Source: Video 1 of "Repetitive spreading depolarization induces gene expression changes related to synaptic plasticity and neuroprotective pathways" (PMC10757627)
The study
The authors induce repeated spreading depolarizations (SD, episodes of profound depolarization of brain tissue) in healthy anaesthetised mice, by focal KCl or by optogenetic stimulation, and measure gene expression in the cortex.

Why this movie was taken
To check whether the KCl stimulus generates an SD. In the KCl group, 1 M KCl is applied through a burr hole in 7-8-week-old female C57Bl6J mice under urethane; the protocol is four stimuli 30 min apart. This is intrinsic optical imaging: white light, CCD camera, skull exposed under mineral oil. There is no fluorescent marker; grey level reports light reflected and absorbed by the tissue. Single greyscale view, apparently not normalised. The paper says signals were recorded for 2.5 min, but does not say whether the movie covers all of this. No clock or scale bar is visible in the frames supplied. The large white object at upper left is not identified.

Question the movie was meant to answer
Does the brightness of the imaged surface change around KCl application, and if so, where and when?

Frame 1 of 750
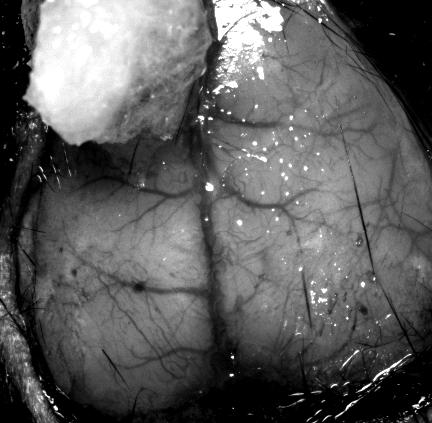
The two cerebral hemispheres of an anaesthetised mouse lie beneath thin, intact skull, divided by the dark superior sagittal sinus. Branching surface vessels, probably mostly veins where they converge on the sinus, stand out because haemoglobin absorbs light, while the paler cortex between them scatters it back. Grey level therefore mixes blood volume, oxygenation and cell swelling, and does not report voltage directly.

Healthy neurons and astrocytes keep extracellular potassium low through Na⁺/K⁺-ATPase activity and glial uptake. Focal 1 M KCl is meant to overwhelm that clearance. In other work, depolarised cells then release more potassium and glutamate, recruiting neighbours in a wave that crosses grey matter at a few millimetres per minute. Water enters the cells, and vessels constrict or dilate as ion pumping raises energy demand, so reflectance should change as a travelling front. Such waves normally stay in one hemisphere, making the other a useful comparison.

At this moment both hemispheres look perfused, with continuous vessels and no distinct front. The cortex beside the unidentified white object is darker, but shadow or local blood could explain that, and the burr hole cannot be located with confidence. One frame cannot establish whether KCl has been applied, so this is only a provisional baseline.

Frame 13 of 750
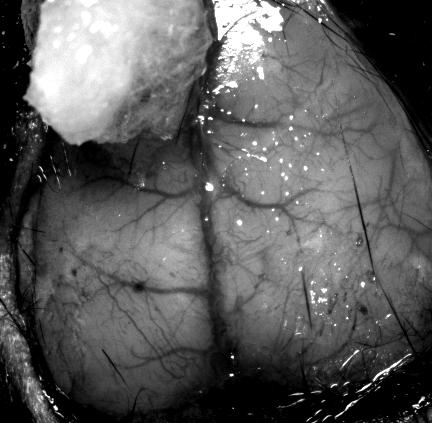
Neither hemisphere shows a spreading depolarization yet. The outer flank of the hemisphere bearing the white object dims by roughly 10-15% during the first nine or so frames, while its medial tissue loses only about 2% and the opposite hemisphere holds level. The white object dims at the same moment and no edge travels, so this is side light settling rather than haemoglobin or swelling changing in the cortex. The surface vessels keep their calibre and contrast on both sides of the sinus, and neurons and astrocytes in view are probably still holding their ion gradients.

This does not show that KCl is absent or ineffective. If the 750 frames span the stated 2.5 minutes, which is unconfirmed, this interval lasts about 2.4 seconds, and a wave moving at 3 mm per minute would cover only about 0.1 mm. Potassium must also first depolarize enough tissue to ignite a wave, and a small focus could lie hidden under the white object. The provisional baseline therefore stands, best judged once the light is steady.

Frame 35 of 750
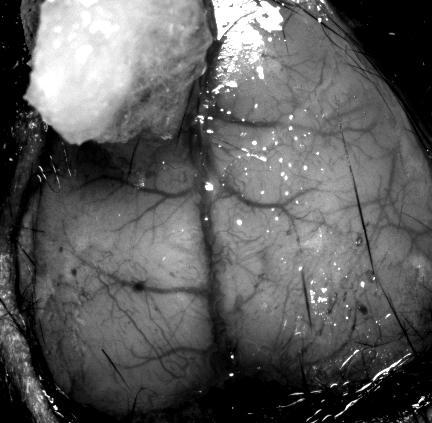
The cortex shows no spreading depolarization. The lateral flank of the hemisphere bearing the white object turns about 5% paler at frame 35, but it does so all at once over a broad patch reaching well behind the anterior transverse vein, with no edge moving out from the object. Up to frame 33 that tissue was level with frame 13. Medial cortex and the opposite hemisphere change by about 1% or less, and the veins keep their calibre.

A depolarization front or an arteriolar constriction would have to spread cell by cell or vessel by vessel, at some 0.05 mm per second, so a patch this wide cannot fill within two frames (about 0.4 seconds if the movie spans 2.5 minutes). A flicker in the side lighting, already seen to change on this flank at the start, is the better explanation. A real wave should appear first beside the stimulus and then advance steadily, staying in this hemisphere; nothing of that kind has begun in the visible tissue.

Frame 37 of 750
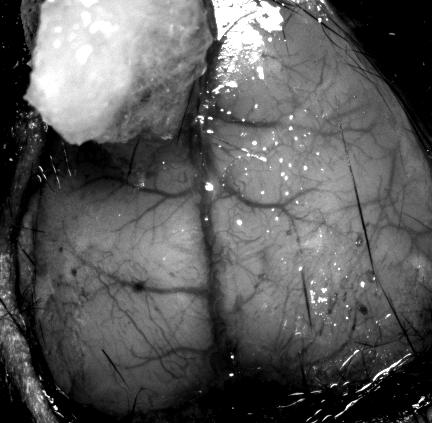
The cortex still shows no spreading depolarization. The lateral flank behind the anterior transverse vein drops back at once to its earlier grey level, losing the paling of frame 35, and the white object dims with it. Tissue and a non-living object changing together point to the lighting or recording, not to potassium, cell swelling or vessel tone. The veins keep their course and calibre, and the opposite hemisphere changes by less than 1%.

If the movie spans 2.5 minutes, two frames last about 0.4 seconds, in which a wave at 3 mm per minute would advance only about 0.02 mm. Arterioles that had constricted would also need seconds to refill. Neurons and astrocytes near the presumed stimulus may be loading with potassium, but nothing here shows it, and the baseline is now steadier than in the opening frames.

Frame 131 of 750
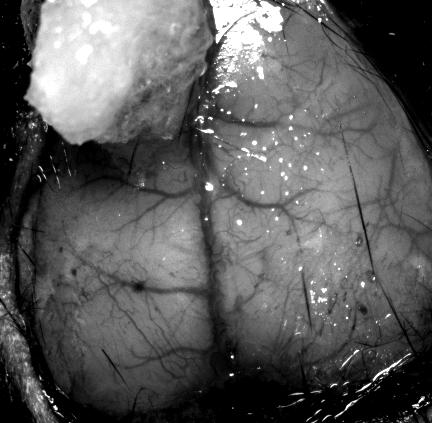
The visible cortex still shows no spreading depolarization, and that absence now carries more weight. On either side of the sinus, the cortex keeps nearly the same grey level, the transverse veins hold their calibre, and no front emerges from the shaded tissue beside the white object. Slight shading differences behind the anterior vein do not form a moving edge. If the movie spans 2.5 minutes, this interval lasts about 19 seconds, enough for a wave at 3 mm per minute to cross roughly 0.9 mm.

Neurons and astrocytes in view are therefore probably still clearing potassium and holding their ion gradients. A wave could have started beneath the object, or potassium may not yet have depolarized enough tissue. The clearest change is a lengthening glint at the midline beside the object, which suggests that surface fluid shifted rather than that the cortex responded; whether that fluid was KCl cannot be told.

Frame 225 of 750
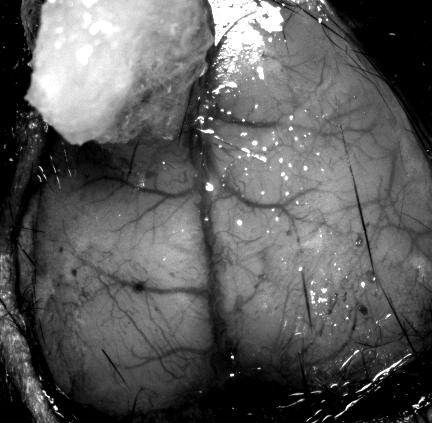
A spreading depolarization has very probably begun and is now emerging from beneath the white object. From about frame 145 the shaded cortex at the object's posterior edge starts to pale. The pale zone grows into a crescent that, by now, reaches the anterior transverse vein and crosses it near the middle. Tissue beside the object has gained roughly 40%, whereas cortex farther back in this hemisphere and the opposite hemisphere are changed by only about 1%. In this dim, shaded strip the change is easy to miss by eye.

A sharp edge that starts at one place and travels steadily is what neurons and astrocytes produce when they depolarize in turn, each releasing potassium and glutamate onto its neighbours. The paling could come from arterioles constricting and haemoglobin leaving, from altered scattering as cells swell, or both. If the movie spans 2.5 minutes, it appears about 29 seconds after the first frame. The object, fibrous and wet, looks like a cotton pledget and has been in place throughout; in other mouse work a KCl-soaked cotton ball is laid on the burr hole (PMC7393358). Potassium could therefore have been building up under it, although the movie does not show KCl being added.

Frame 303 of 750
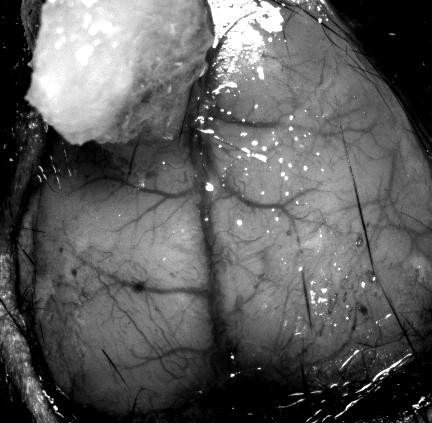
The spreading depolarization crosses the anterior transverse vein and advances into the cortex behind it. A convex pale front now runs across the hemisphere bearing the white object, about halfway to the posterior transverse vein in the middle of the hemisphere and lagging toward the midline. Tissue just behind the anterior vein on the lateral side has gained about 20%; cortex ahead of the front and the whole opposite hemisphere are within a few percent of baseline. Paling continues beside the object.

Neurons and astrocytes at the edge are probably losing their ion gradients now, and passing beneath the vein without a pause fits spread through grey matter rather than along vessels. The front covers about 0.3 of the hemisphere's visible width in this interval. If that width is 4-5 mm and the movie spans 2.5 minutes, it moves at roughly 4-6 mm per minute, close to the 3.9 mm per minute reported in other mice given KCl (PMC7393358).

The large veins keep their calibre, so blood, if it is leaving, leaves vessels too small to resolve. Cell swelling could also add to the paling.

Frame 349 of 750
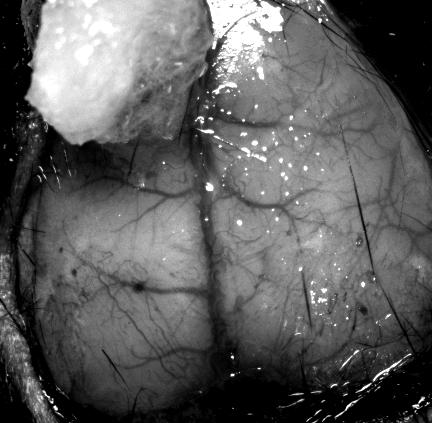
The spreading depolarization continues backward at a steady pace. Its pale front has reached the posterior transverse vein in the middle of the hemisphere bearing the white object and has passed it on the lateral side, while near the midline it is still between the two veins. Tissue just behind the anterior vein on the lateral side is now about 25% paler than at baseline and is not darkening; only the cortex beside the object, reached first, has stopped gaining. The opposite hemisphere stays level.

A thin surface branch near the midline, just behind the anterior vein, fades as the front passes and keeps only about a fifth of its contrast, while the thicker vein beside it keeps its width. That is probably an arteriole clamping down and losing blood. In other work arterioles in anaesthetised mice narrow sharply behind the front, when astrocyte endfeet swell (PMC6594042) and astrocyte calcium rises (PMC8037646). Less haemoglobin in small vessels would then explain much of the paling, with altered scattering from swollen cells as a further possible part.

If the movie spans 2.5 minutes, these 9 seconds carry the front about a fifth of the hemisphere's visible width, the same pace as before.

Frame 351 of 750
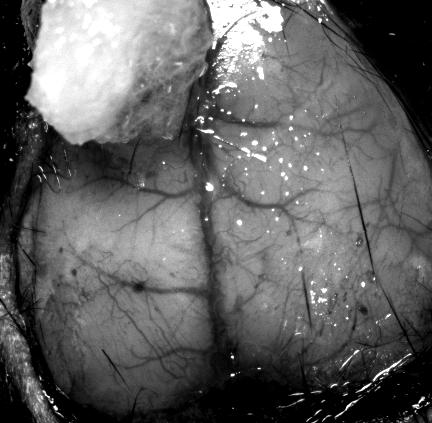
The spreading depolarization cannot have moved measurably in this step. If the movie spans 2.5 minutes, about 0.4 seconds pass, in which a wave of a few mm per minute covers a few hundredths of a millimetre. The whole lateral flank of the hemisphere bearing the white object nevertheless brightens at once, by more than 15% just behind the anterior vein and by about 8% even near the hind edge, which the front has not reached. The white object brightens as well, and the opposite hemisphere slightly.

Neurons, astrocytes and arterioles do not change together over several millimetres within a fraction of a second, and the object has no circulation, so extra side light is the explanation. The paling that built up over the previous frames is separate: it has a travelling edge and stays on one side of the sinus. The thin branch near the midline remains faded, so its constriction is probably continuing.

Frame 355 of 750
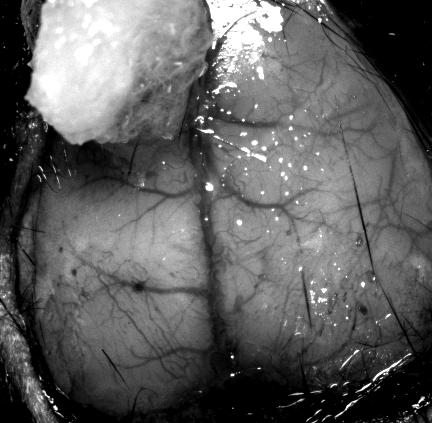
The cortex behind the front stays pale; it has not entered a darker phase. The lateral tissue just behind the anterior vein dims sharply from frame 351, but the white object and the still-unreached hind cortex dim too, so this is mostly the extra side light fading. Once it has, that tissue is still paler than before the wave arrived, and the opposite hemisphere is back at its own level. Some extra side light remains, so the depth of paling on the flank is overstated for the moment.

Neurons and astrocytes there are probably still depolarized or only starting to restore their ion gradients, with small arterioles still constricted: the thin branch near the midline remains nearly invisible. The large veins keep their calibre. If the movie spans 2.5 minutes, these 0.8 seconds give the front almost no time to advance, and it still lies at the posterior vein in the middle of the hemisphere.

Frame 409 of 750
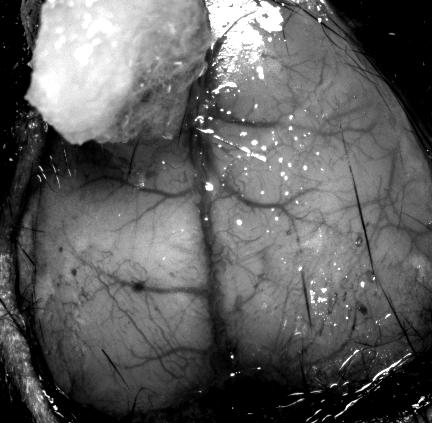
The spreading depolarization passes beneath the posterior transverse vein. In the hemisphere bearing the white object the pale front now lies behind that vein in the middle and on the lateral side, where tissue has gained some 25% or more, partly from extra side light that persists. Near the midline it is still in front of the vein, so the front runs obliquely with its lateral part leading. Pale cortex stretches unbroken from the object to this edge, and the opposite hemisphere shows nothing comparable.

Neurons and astrocytes along the edge are probably depolarizing while small arterioles constrict. The thin branch behind the anterior vein is still almost invisible, some 15 seconds after it faded if the movie spans 2.5 minutes, whereas the large veins keep their calibre. In other anaesthetised mice the constriction lasts about 50 seconds (PMC6594042), so a delayed refill is expected. Cortex reached early has not clearly darkened.

Over these 11 seconds the front moves about a quarter of the hemisphere's visible width, at a pace like that seen farther forward.

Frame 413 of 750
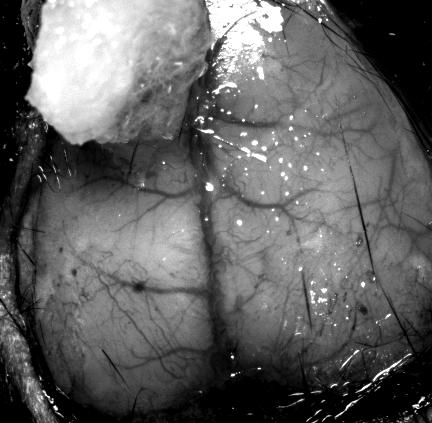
The spreading depolarization makes no visible advance over these four frames. Its front still lies behind the posterior transverse vein except near the midline, with pale cortex all the way forward to the white object. If the movie spans 2.5 minutes, about 0.8 seconds have passed, in which a wave of a few mm per minute would cover only about 0.05 mm.

The lateral flank brightens abruptly, and so do the white object, the hind cortex the wave has not reached and, by about 1%, the opposite hemisphere. A change shared with a lifeless object is extra side light, as at frame 351, not renewed constriction or swelling. The neurons, astrocytes and arterioles are therefore probably in the same state as before, and the thin branch behind the anterior vein remains faded. Until the light settles, grey level on the flank cannot be used to judge how deep the response is.

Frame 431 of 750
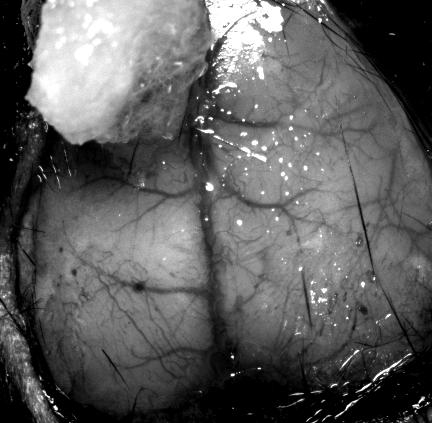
The cortex reached first by the spreading depolarization is now starting to lose its paling, while the front keeps moving backward behind the posterior transverse vein. Most of the sudden dimming over these frames is the extra side light going out again, since the white object and unreached hind cortex dim in step. With the light back to its earlier level, however, tissue beside the object is clearly less pale than at frame 349, and lateral tissue just behind the anterior vein slightly less so. Both remain well above baseline, and the opposite hemisphere is within about 1%.

The thin branch near the midline begins to reappear, so arterioles there are probably relaxing and blood is returning. Neurons and astrocytes in that zone may be pumping their ion gradients back, which grey level cannot show. The large veins keep their calibre. If the movie spans 2.5 minutes, this 3.6-second interval allows the front only a small step.

Glossy patches grow on the white object, suggesting that liquid is still moving on it. Even if that liquid is KCl, these patches came long after the paling began, so they cannot mark the trigger.

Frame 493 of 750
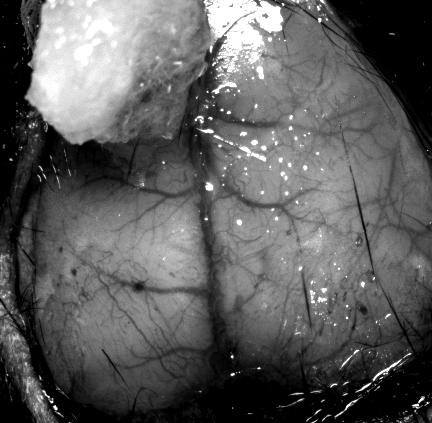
The spreading depolarization reaches the hindmost transverse vein of the hemisphere bearing the white object. In the middle and laterally its pale front approaches that vein, and near the midline it has now crossed the posterior vein, where it had lagged. The medial paling is weaker, about 8-9% against 15-25% laterally. The opposite hemisphere stays within 1%.

Behind the front the hemisphere recovers in the order it was invaded: the cortex beside the object and behind the anterior vein loses paling but is still brighter than at baseline. The thin branch behind the anterior vein has regained nearly all its contrast, so it stayed faded for roughly 20-35 seconds if the movie spans 2.5 minutes. Arterioles there have probably reopened and brought haemoglobin back. Neurons and astrocytes near the hindmost vein are probably now losing their ion gradients.

The front still spreads beneath the large veins, which keep their calibre, as expected if potassium and glutamate carry it through grey matter. It is slowing slightly, to about three quarters of its earlier pace.

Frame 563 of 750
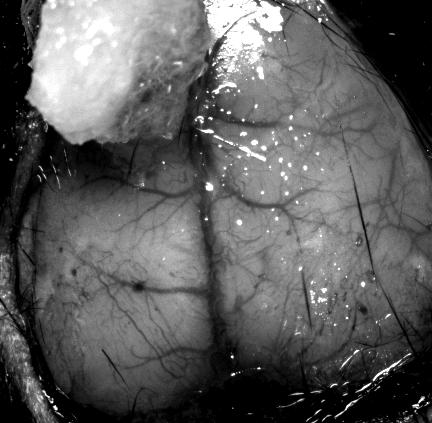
The spreading depolarization sweeps through the posterior cortex and has now covered over 90% of the visible hemisphere bearing the white object. Tissue behind the hindmost vein pales by 13-22% in the middle and laterally, and the front nears the hind edge; the posteromedial corner is only beginning to respond. The opposite hemisphere is level within 1%.

A thin medial branch between the posterior and hindmost veins now fades, losing about half its contrast as the front passes. The branch behind the anterior vein did the same earlier and has since returned, slightly darker than it began. Constriction therefore probably travels with the wave and is followed by refilling, rather than striking the whole hemisphere at once. Neurons and astrocytes at the hind edge are probably depolarizing while those farther forward restore their ion gradients.

Farther forward, the paling keeps fading: about 11% is left behind the anterior vein laterally, and anteromedial cortex near the sinus is already close to its starting level. These 14 seconds, if the movie spans 2.5 minutes, carry the front about a fifth of the hemisphere's visible width.

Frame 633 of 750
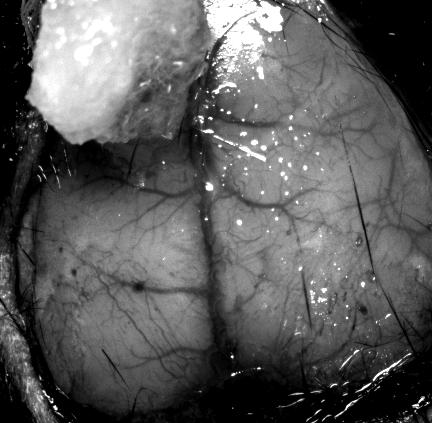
The spreading depolarization reaches the last visible cortex, and a darker phase begins behind it near the midline. In the hemisphere bearing the white object, the posteromedial corner pales by about 12% and the front runs out at the hind edge. Meanwhile a strip of cortex beside the sinus, from the object to the posterior vein, falls 3-8% below its starting brightness. Lateral and posterior tissue is losing its paling but is still brighter than at baseline. The opposite hemisphere has drifted by only about 1%.

The strip that darkens first paled weakly, so the dark phase does not simply mirror the pale one. Neurons and astrocytes there have probably passed the initial depolarization and are spending ATP to pump ions back. Blood returning through reopened arterioles, oxygen use exceeding supply, or both would darken the tissue. The branch behind the anterior vein stands out more than at the start, which fits refilled or less oxygenated blood; the one between the posterior and hindmost veins is still faded.

The large veins keep their calibre, so the vascular response lies in smaller vessels.

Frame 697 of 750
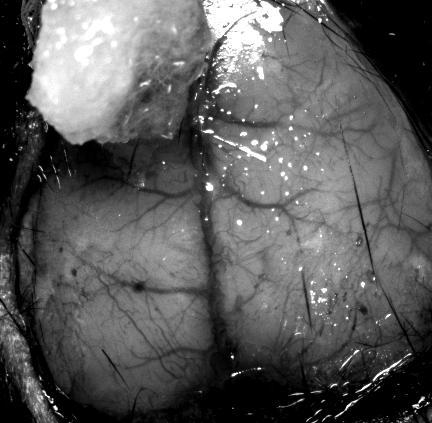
The darker phase spreads from the midline across the front of the hemisphere bearing the white object. Medial cortex between the transverse veins is now 9-12% below its starting brightness, and tissue beside the object has also dropped below it. Lateral cortex behind the anterior vein is still about 3% brighter than at baseline, and the posterior cortex about 8-12%, so what looks like general dulling is partly the pale phase wearing off. The opposite hemisphere shows no matching loss.

The thin branch between the posterior and hindmost veins has recovered its contrast, as the anterior one did earlier, so arterioles there have probably reopened. In other work on wild-type mice, blood volume dips with the wave, rebounds, then stays slightly reduced (PMC8752088). Darkening could thus be the rebound, or deoxygenation if blood supply lags behind oxygen use; single-band grey level cannot separate them. Beside the object, deeper shade from the wetter material may add to it.

In other work neurons and astrocytes in healthy cortex usually repolarize within about a minute. Cells reached first may therefore have restored much of their ion gradients. The large veins keep their calibre.

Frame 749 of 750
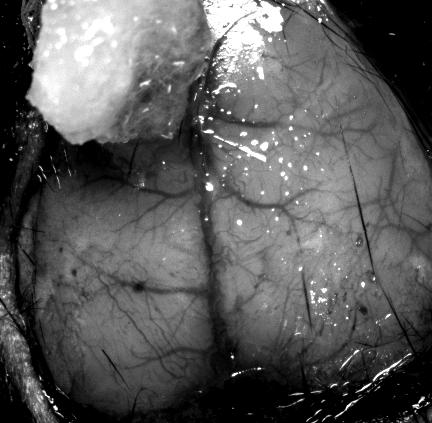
The hemisphere bearing the white object ends the movie divided between two stages of the same response. Anterior and medial cortex is in a darker phase, about 11-13% below its starting brightness between the transverse veins and lower still beside the object. Posterior and lateral cortex, reached last, is still 4-10% brighter than at the start and is fading. Lateral tissue behind the anterior vein has come back to within about 2% of baseline. The opposite hemisphere has changed by no more than about 1%, no second pale front appears, and the large veins keep their calibre.

Neurons and astrocytes in the tissue reached first have probably repolarized, while blood volume and oxygenation are still abnormal; grey level cannot tell which. Darkness at this stage therefore need not mean continuing depolarization.

Overall, one pale front emerged from beneath the object at about frame 145, crossed the visible hemisphere by about frame 600 and was followed by darkening from about frame 560 near the midline. Thin branches faded with the front and returned. That pattern is strong evidence for a single spreading depolarization starting at the presumed KCl site, though the moment of KCl application and voltage were not recorded, and absolute speed depends on an assumed scale.

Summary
Neurons and astrocytes keep extracellular potassium low by ATP-driven pumping and glial uptake. In other work, focal KCl overwhelms this clearance, and depolarization spreads as cells release potassium and glutamate, altering blood supply, oxygenation and cell volume. These change reflectance; voltage is not measured here.

Times assume that 750 frames span 2.5 minutes, which is unconfirmed. After side light settled in the first frames, both hemispheres held a stable baseline. From about frame 145 (29 s) cortex at the posterior edge of the white object paled. The pale front reached the anterior transverse vein by frame 225 (45 s), lay halfway to the posterior vein by 303 (61 s), reached that vein in mid-hemisphere by 349 (70 s), approached the hindmost vein by 493 (99 s) and reached the hind edge by about 600 (120 s), its medial part lagging. Paling was about 10-30% in most tissue and greater in the dark shade beside the object. It faded in the order of invasion. From about frame 560 (112 s) cortex near the midline fell below its starting brightness, and by frame 749 anterior and medial cortex was darker than at the start while posterior cortex was still paler. The opposite hemisphere stayed within about 1%.

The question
Yes, brightness changes clearly, in the hemisphere bearing the object only, as a travelling front that starts at the object. Frame 131 shows baseline; 225 the first crescent; 303, 409 and 493 the advance; 749 the split between dark anterior and pale posterior cortex. This is strong evidence for one spreading depolarization. The object looks like a wet cotton pledget, as used for KCl elsewhere (PMC7393358), and is in place from the first frame, so the onset of KCl cannot be timed and the burr hole is hidden. There is no NaCl control. Abrupt changes at frames 35, 351-355 and 411-431 also affect the object and are lighting. The front crosses about one hemisphere width per minute, or 4-5 mm per minute if that width is 4-5 mm, compatible with mouse values (PMC7393358, PMC8037646).

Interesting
First, thin surface branches fade as the front passes and reappear; one stays faded for about 20-35 s, while large veins keep their calibre. They are probably arterioles constricting, as in other mice (PMC6594042), so blood loss explains part of the paling; swelling may add to it. I am sure of the fading, moderately sure of the vessel type. Two-photon imaging would test it.

Second, the darker phase starts near the midline, where paling was weakest, so the two phases probably have different causes. Returning blood or deoxygenation could darken the tissue. Multiwavelength reflectance and speckle flow imaging would separate them.

Third, the companion light-triggered movie, from another preparation, shows the wave travelling away from the fibre with a pale band of only about 3%, then darkening of about 15-18%. The balance between phases may depend on stimulus, animal or lighting; I am unsure which. Both stimuli in the same mouse, with a DC electrode, a NaCl control and longer recording, would tell.

